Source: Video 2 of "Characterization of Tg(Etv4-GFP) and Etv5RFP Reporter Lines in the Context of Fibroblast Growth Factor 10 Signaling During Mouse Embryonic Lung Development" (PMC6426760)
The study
The authors describe two fluorescent reporter mouse lines, for the transcription factors ETV4 (GFP) and ETV5 (RFP), in embryos and in embryonic lungs, and test how the reporters relate to FGF10 signalling.

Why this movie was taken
It is part of the basic description of the ETV5 reporter in lung. A lung from an E12.5 embryo carrying Etv5-CreERT2-RFP (CreERT2/RFP knocked into the 3' untranslated region of Etv5) was placed on a porous membrane over culture medium and live imaged; no FGF10 inhibitor is mentioned for this experiment. Red is RFP, reporting Etv5 expression; the grey image appears to be transmitted light (not stated). Single panel showing part of the explant. The printed clock runs from 0 to 23 h (caption: 24 h); 47 frames, so about 30 min apart if evenly spaced. No scale bar is visible in the frames supplied.

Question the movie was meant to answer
Where in the cultured lung is the ETV5 reporter seen, and how do its distribution and brightness, and the shape of the labelled tissue, behave over time?

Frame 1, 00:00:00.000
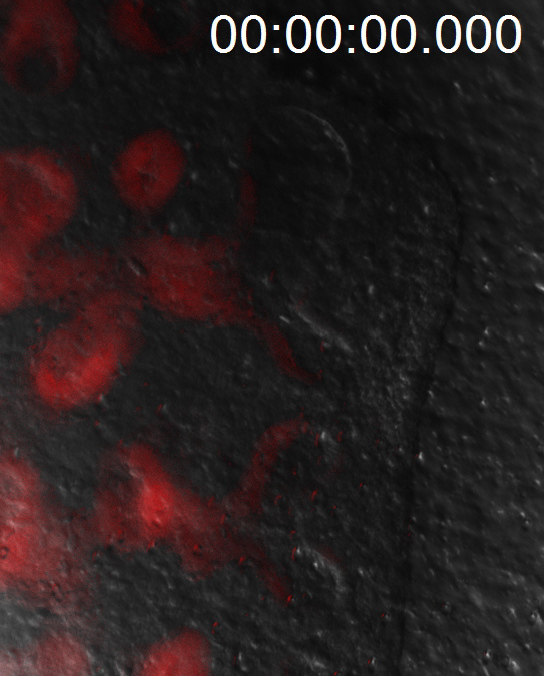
The embryonic lung at this stage is a branching epithelial tree embedded in mesenchyme. In other work, distal mesenchyme secretes FGF10, which activates FGFR2b on nearby epithelium; ERK signalling then raises the transcription factors ETV4 and ETV5, which help keep tip cells proliferative and undifferentiated. RFP here reports Etv5 transcription, with a lag because the protein must mature and then persists, so fading will trail any real shutdown. The culture asks whether Etv5-expressing epithelium keeps its pattern while the explant grows without the embryo's circulation.

At the start, the epithelium already expresses the reporter as rounded buds joined by broader stalks, while the mesenchyme between them is near background. Expression is uneven: one bud carries its strongest RFP in a crescent around its blunt end and is weaker toward its stalk, as expected if tip cells receive most FGF10, although thicker or better-focused epithelium would also look brighter. Another bud shows a labelled wall around a dark centre, probably its lumen. Toward the likely explant margin, thin, weakly labelled epithelial strips end beside rounded outlines with little RFP. These outlines may be peripheral buds, either low in Etv5 or poorly captured in this focal plane; later frames may tell.

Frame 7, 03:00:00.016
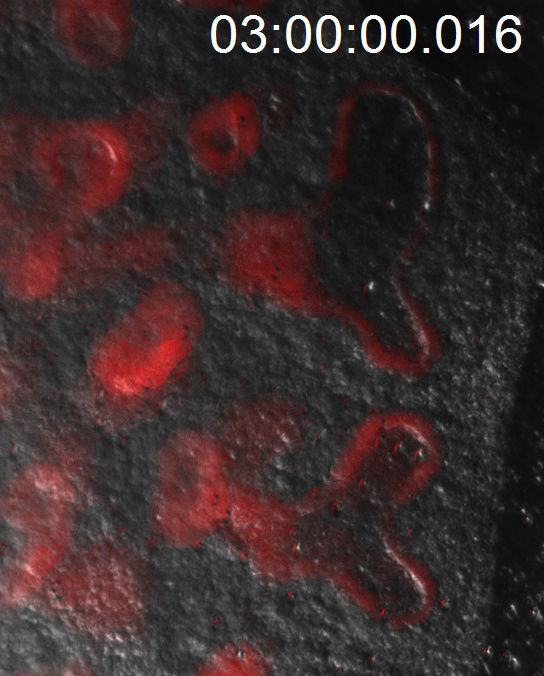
The peripheral outlines now prove to be epithelial buds that express Etv5: the thin "strips" noted earlier are their side walls, and RFP has filled in around the tips to form nearly continuous rims around wide, dark spaces, probably lumens. The rise is not continuous. In the first half hour RFP dims across the labelled tissue as the explant jumps and the focus and lighting change, so that loss need not mean less Etv5. It then climbs at every step, first along the inner sides of the peripheral buds and later around their far ends. That order suggests reporter accumulation, from sustained FGF signalling or from RFP maturing after dissection. The unlabelled tissue sharpens over the same hours, though, so settling and flattening could also bring more wall into focus.

After the early dip the interior bud stays brightest in its crescent and ends brighter as a whole. The lower peripheral bud shows two lobes around a cleft, but its diverging walls were present at the start, so this is not a new split. Grainy RFP patches emerging between stalks are probably buds at another depth. Most displacement is the explant shifting together with its margin, not outgrowth.

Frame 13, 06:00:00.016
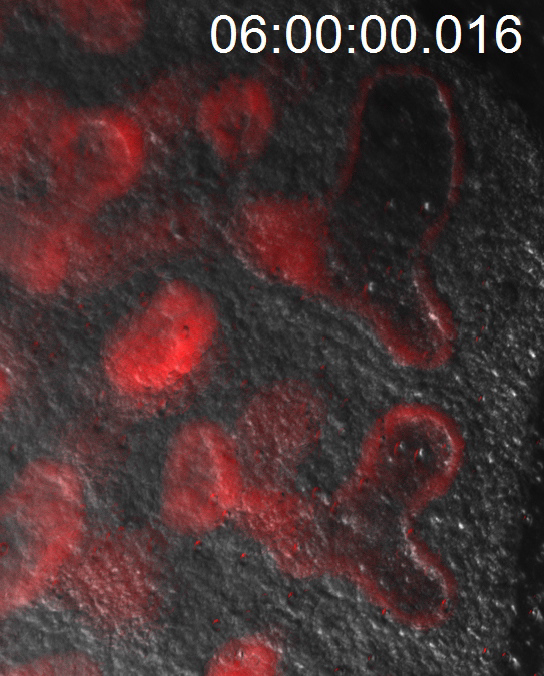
The epithelium keeps expressing Etv5 in the same buds and stalks, and the explant spreads modestly: structures near the margin move outward slightly further than interior ones, with the edge advancing too. Mesenchymal growth or flattening on the membrane could both do this.

The clearest change is that the grainy patch beside the lower stalk gradually resolves into a rounded, weakly RFP-positive shape. This supports the idea of a bud at another depth, probably swelling or coming into focus. The interior bud widens, and its RFP extends from the crescent across most of its face. Etv5 may be rising beyond the tip, but tilting or flattening would also blur that gradient.

The large peripheral bud now has a more continuous RFP rim along its outer wall, still thin around its wide cavity, perhaps because luminal fluid stretches the epithelium. Neither peripheral bud makes a new branch: in the lower one, lobes and cleft advance together, so the cleft has not clearly deepened.

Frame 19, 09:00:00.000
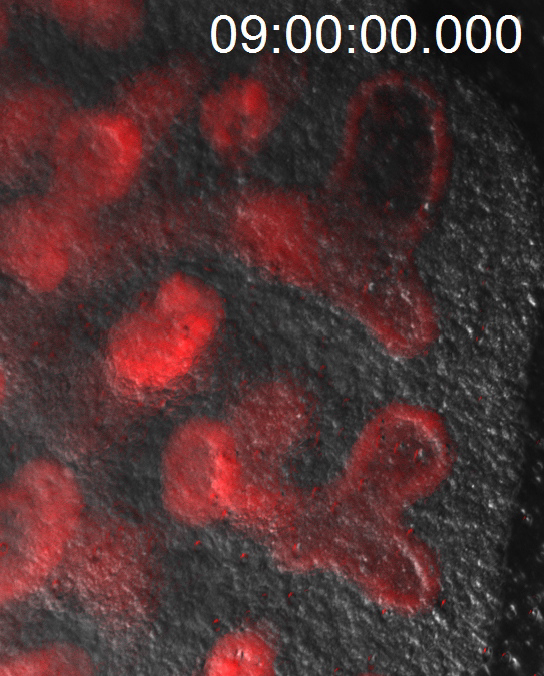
The explant stops spreading and draws in: its margin retreats and both peripheral buds shift inward with it, so the earlier outward movement was not sustained growth.

Meanwhile the large peripheral bud's dark cavity narrows. RFP-positive tissue first covers the junction with its stalk, then its lower lobe, while the rim of the upper lobe thickens. The lower bud changes similarly, with thicker walls and a labelled haze across its lumen. Probably the lumens lose fluid or pressure, letting stretched epithelium recoil into taller cells; a tilt bringing the epithelial roof into view would look similar. Either way, the stronger signal need not mean more Etv5 transcription per cell. Airway smooth muscle can squeeze such lumens, but half-hour sampling would miss brief contractions.

The brightest interior bud gradually acquires a notch on one side, becoming kidney-shaped. This may be an early cleft, or the bud turning. In the lower peripheral bud, cleft and lobes retreat together, so branching has still not advanced there.

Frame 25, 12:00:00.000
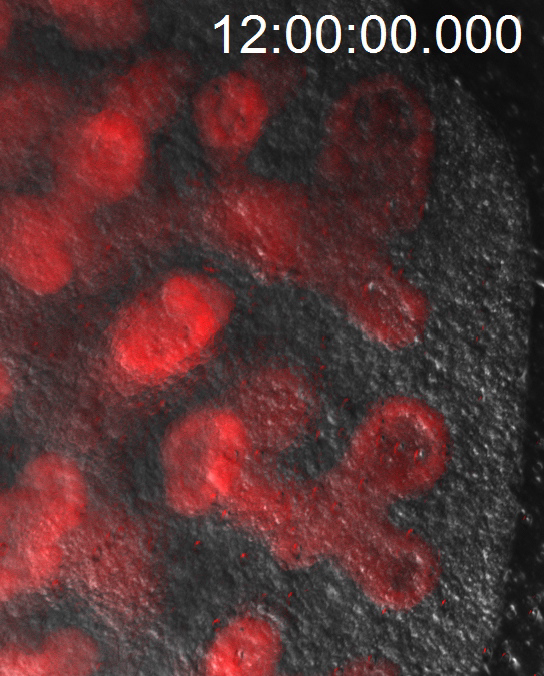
The epithelium keeps expressing Etv5 well into culture, and several inner buds look rounder and more evenly labelled. RFP across the field still climbs, by about a fifth since 9 h. Stable RFP alone would hold steady, so continued reporter synthesis under sustained FGF signalling is likely, although thicker tissue in focus would add to it.

In the large peripheral bud, RFP gradually veils the upper lobe's cavity from the stalk toward the tip, leaving a small dark pocket. The lobe stays about as wide, while its rim blurs rather than thickens. That weakens my recoil explanation here: the epithelial roof or floor is probably entering the focal plane as this part of the explant continues to draw in.

The lower peripheral bud begins to branch more deeply. Its lobes nearly hold position, their walls look thicker around smaller lumens, and the cleft base between them recedes steadily toward the stalk. The cleft becomes about a fifth to a third deeper, more than the remaining drift of the explant can account for, so the fork is being carved inward before the lobes advance.

The notch in the brightest interior bud is soon filled by weaker RFP, leaving an oval outline. A rounded bright patch stays distinct at that end, so a fold in a turning bud and an early lobe both remain possible.

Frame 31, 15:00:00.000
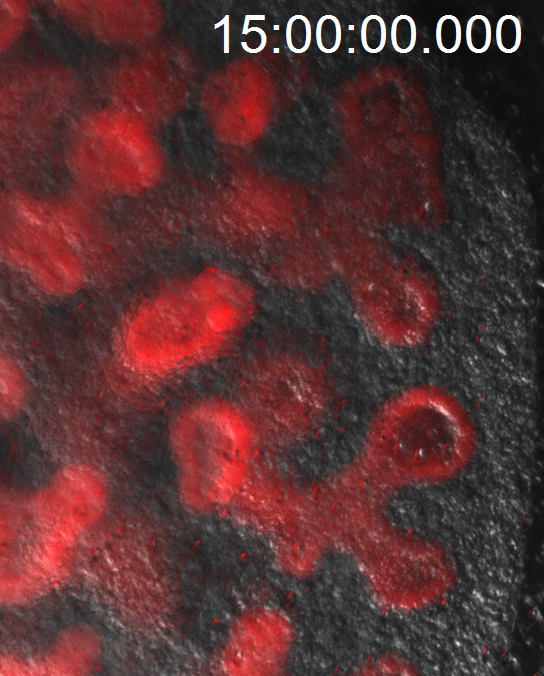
The epithelium now shows its clearest branching progress. In the lower peripheral bud, both RFP-positive lobes advance toward the margin while the cleft base between them stays nearly in place, so the cleft deepens. The upper lobe moves nearly three times as far as the lower one and closes on the explant edge, which itself creeps outward again. The lower lobe only about keeps pace with that edge, so general spreading could explain much of its advance. The upper lobe's gain fits tip outgrowth from an existing fork, probably through proliferation and cell movement; in other cultured lungs, tip cells migrate faster than cleft cells [PMC6156511]. A small bulge on the stalk's lower side also stands out more and could be an early side bud.

The upper lobe swells around an opening lumen, which clears gradually inside a bright RFP rim, whereas its sister's lumen becomes veiled. If the two share one lumen, a pressure change alone should not produce opposite effects; local wall compliance or tilt probably contributes. The other peripheral bud's lower lobe rounds up around a new dark centre.

Two interior buds change from evenly labelled to rim-bright, and the oval one lengthens. Their paler centres probably reveal lumens rather than local loss of Etv5.

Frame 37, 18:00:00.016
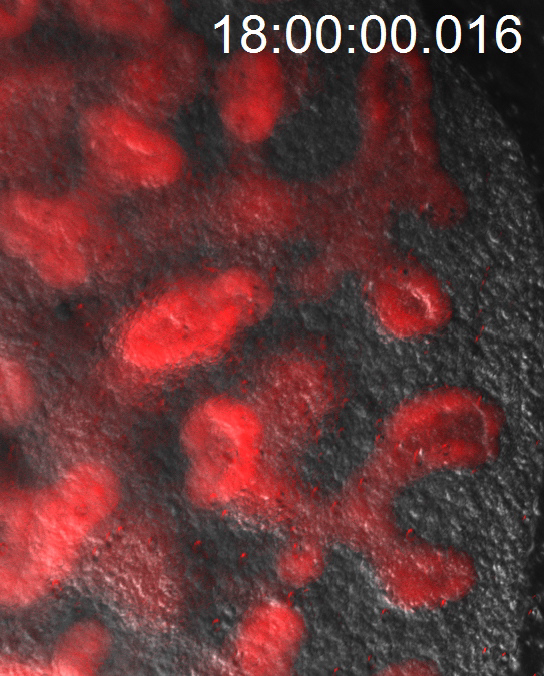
The epithelium moves from swelling to elongating and making branches. In the lower peripheral bud, both lobes extend toward a nearly stationary explant margin, outpacing the slight drift of interior buds, while the cleft base barely moves. The bulge noted on its stalk rounds up on a narrowed neck and gains RFP, supporting a true side bud with distal, Etv5-expressing character. The brightest interior bud also pushes out a small lobe at its margin-facing end.

The upper lobe's round lumen narrows, mostly after 16 h, as the lobe lengthens and its end flattens. No new cleft is visible at that end. The neighbouring bud's lower lobe also closes its lumen to a slit, while its upper lobe slims and the shoulder between them projects outward. Similar closure in separate buds suggests falling luminal pressure, perhaps with smooth-muscle squeezing, though tilt could contribute.

A tip–stalk difference in RFP now appears in the lower peripheral bud. At 15 h its lobes and stalk were about equally bright; now the lobes are about 1.4 times as bright, because they brighten by more than a third while the stalk stays level. Stronger FGF signalling at the advancing tips would do this, but thicker, more closely packed walls around closing lumens and a slimming stalk probably contribute.

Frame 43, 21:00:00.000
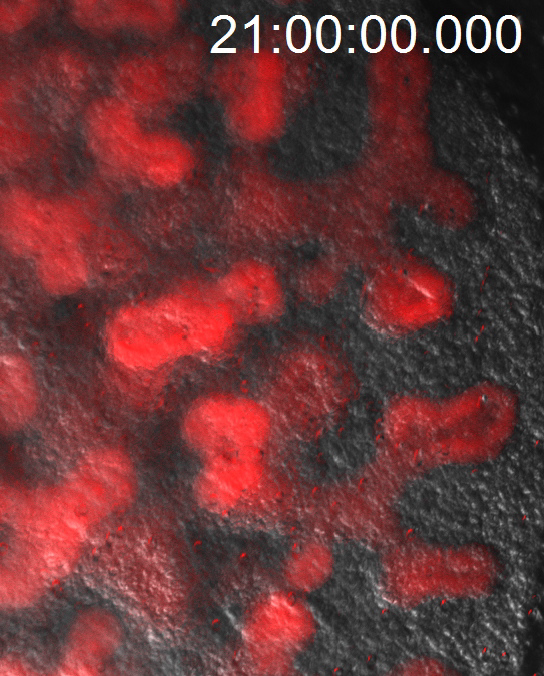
Several interior buds now subdivide, so branching is no longer confined to the margin. The brightest elongated bud gradually sets off a rounded lobe at one end, the bud below it deepens its waist into an hourglass as its upper lobe broadens, and another bends into two lobes. Because these waists deepen steadily while neighbours barely drift, they are probably real clefts, although buds turning in depth could contribute. In other work, smooth muscle forming at the cleft helps shape such splits; it is unlabelled here. Strong RFP in the resulting lobes fits each keeping Etv5-expressing tip character.

The long rise in RFP ends at about 19–20 h. The lower peripheral bud levels off and then dims slightly, which could be slower Etv5 expression, thinner tissue or bleaching; the brightest interior buds reach the display ceiling, so their plateau says little.

In the lower peripheral bud, both lobes lengthen and slim around slit-like lumens while the cleft base stays put. The upper lobe's flattened end has not split, so bifurcation there gets no support; the lower lobe's end is now squared. The side bud enlarges, and the other peripheral bud's shoulder rounds into a small lobe, probably a new side branch. Its lower lobe becomes angular.

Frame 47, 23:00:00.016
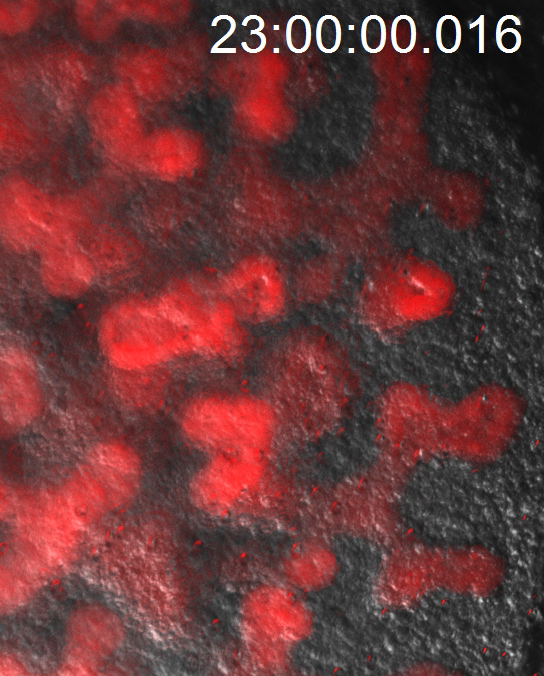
The epithelium keeps subdividing to the end, and its tips retain Etv5 reporter. The interior hourglass bud cuts a steadily deeper notch on the side away from the margin while its opposite wall barely moves, so this cleft is one-sided. The bud bent into two lobes turns more sharply, and a previously straight-sided bud nearby gains a waist above a rounded end.

In the lower peripheral bud, both lobes narrow behind knob-like ends, with a shoulder bulging at the upper lobe's base. Local widening beside narrowing suggests cell rearrangement or mesenchymal constraint rather than uniform swelling; neither end has split. The neighbouring bud's small side lobe extends on a clearer neck.

That bud's lower lobe gradually concentrates RFP around its margin-facing end as its inner side pales. FGF-driven tip–stalk patterning could do this, but RFP persistence makes tilting or wall thickening at least as likely over two hours. Stalks remain weaker than tips. Continued branching supports active growth signalling, without testing FGF10's role.

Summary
Epithelial tubes branch through mesenchyme. In other work, mesenchymal FGF10 acts through epithelial FGFR2b and ERK to raise Etv5 in growing tips, and Etv5 is among the first genes to fall when this signal is blocked [PMC6351499]. At 0 h, RFP already marks epithelial buds and stalks. By 3–6 h it also outlines the peripheral buds, whose thin walls surround wide, dark spaces, probably lumens. The explant first spreads, then draws in by about 9 h. By 12 h these cavities are narrower or veiled by labelled epithelium, through wall thickening, falling luminal pressure or a change in focal plane.

Branching starts earlier than the outgrowth that makes it obvious. Between 9 and 12 h the cleft base of the lower peripheral bud recedes, deepening the fork by about a fifth to a third. From 12 h its upper lobe advances, and by 18 h both lobes do, while the cleft base stays nearly in place and a side bud stands out on its stalk. From 15 to 23 h, interior buds set off lobes and form waists, and a small lobe extends from the other peripheral bud. The epithelium thus goes from little net branching to active branching, and most new lobes keep the reporter. Proliferation, smooth muscle and FGF10 itself were not observed.

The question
The movie answers this partly. RFP marks the epithelium and stays near background in the mesenchyme around the peripheral lobes; the haze that grows between inner buds may be out-of-focus epithelium. Interior buds are generally brighter than stalks throughout, but in the lower peripheral bud lobes and stalk are about equally bright from 9 to 15 h, and the lobes become about 1.4 times brighter only by 18 h. Brightness dips in the first half hour with a focus and lighting change, rises until about 19–20 h, then levels off. The lower peripheral bud dims by roughly a tenth to a sixth from 18 to 23 h, and the brightest interior buds reach the display ceiling, so there is no general shutdown but late changes in those buds are hidden. The labelled tissue changes from rounded or thin-walled buds at 6 h to elongated, lobed and subdivided ones at 18 and 23 h. The movie cannot show whether Etv5 transcription rises per cell, because RFP maturation and persistence, tissue thickness and focus all affect brightness. Nor does it test dependence on FGF10.

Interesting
1. Lumen width and lobe advance are not simply linked. The lower peripheral bud's upper lobe advances while its lumen opens (12–15 h) and continues as it closes (15–18 h). Falling luminal pressure is therefore an unlikely trigger, and in other lung explants negative transpulmonary pressure reduces branching [PMC8673560]. Confidence is moderate, since tilt could mimic opening or closure. Confocal stacks while luminal pressure is controlled would test this.

2. The interior hourglass bud forms a one-sided cleft, its opposite wall barely moving (21–23 h). Localised smooth muscle or matrix might constrain one face. I am moderately sure of the shape change and unsure of the cause. A smooth-muscle reporter imaged alongside RFP, then local ablation of that muscle, would test it.

3. Several interior buds remain brighter than the peripheral ones, although both branch. Etv5 level might therefore not predict branching rate simply, or buds pointing toward the objective may just present more tissue. The difference is clear, but its meaning is uncertain. Confocal RFP normalised to an epithelial marker, with Etv5 and Fgf10 in situ hybridisation, would separate these.

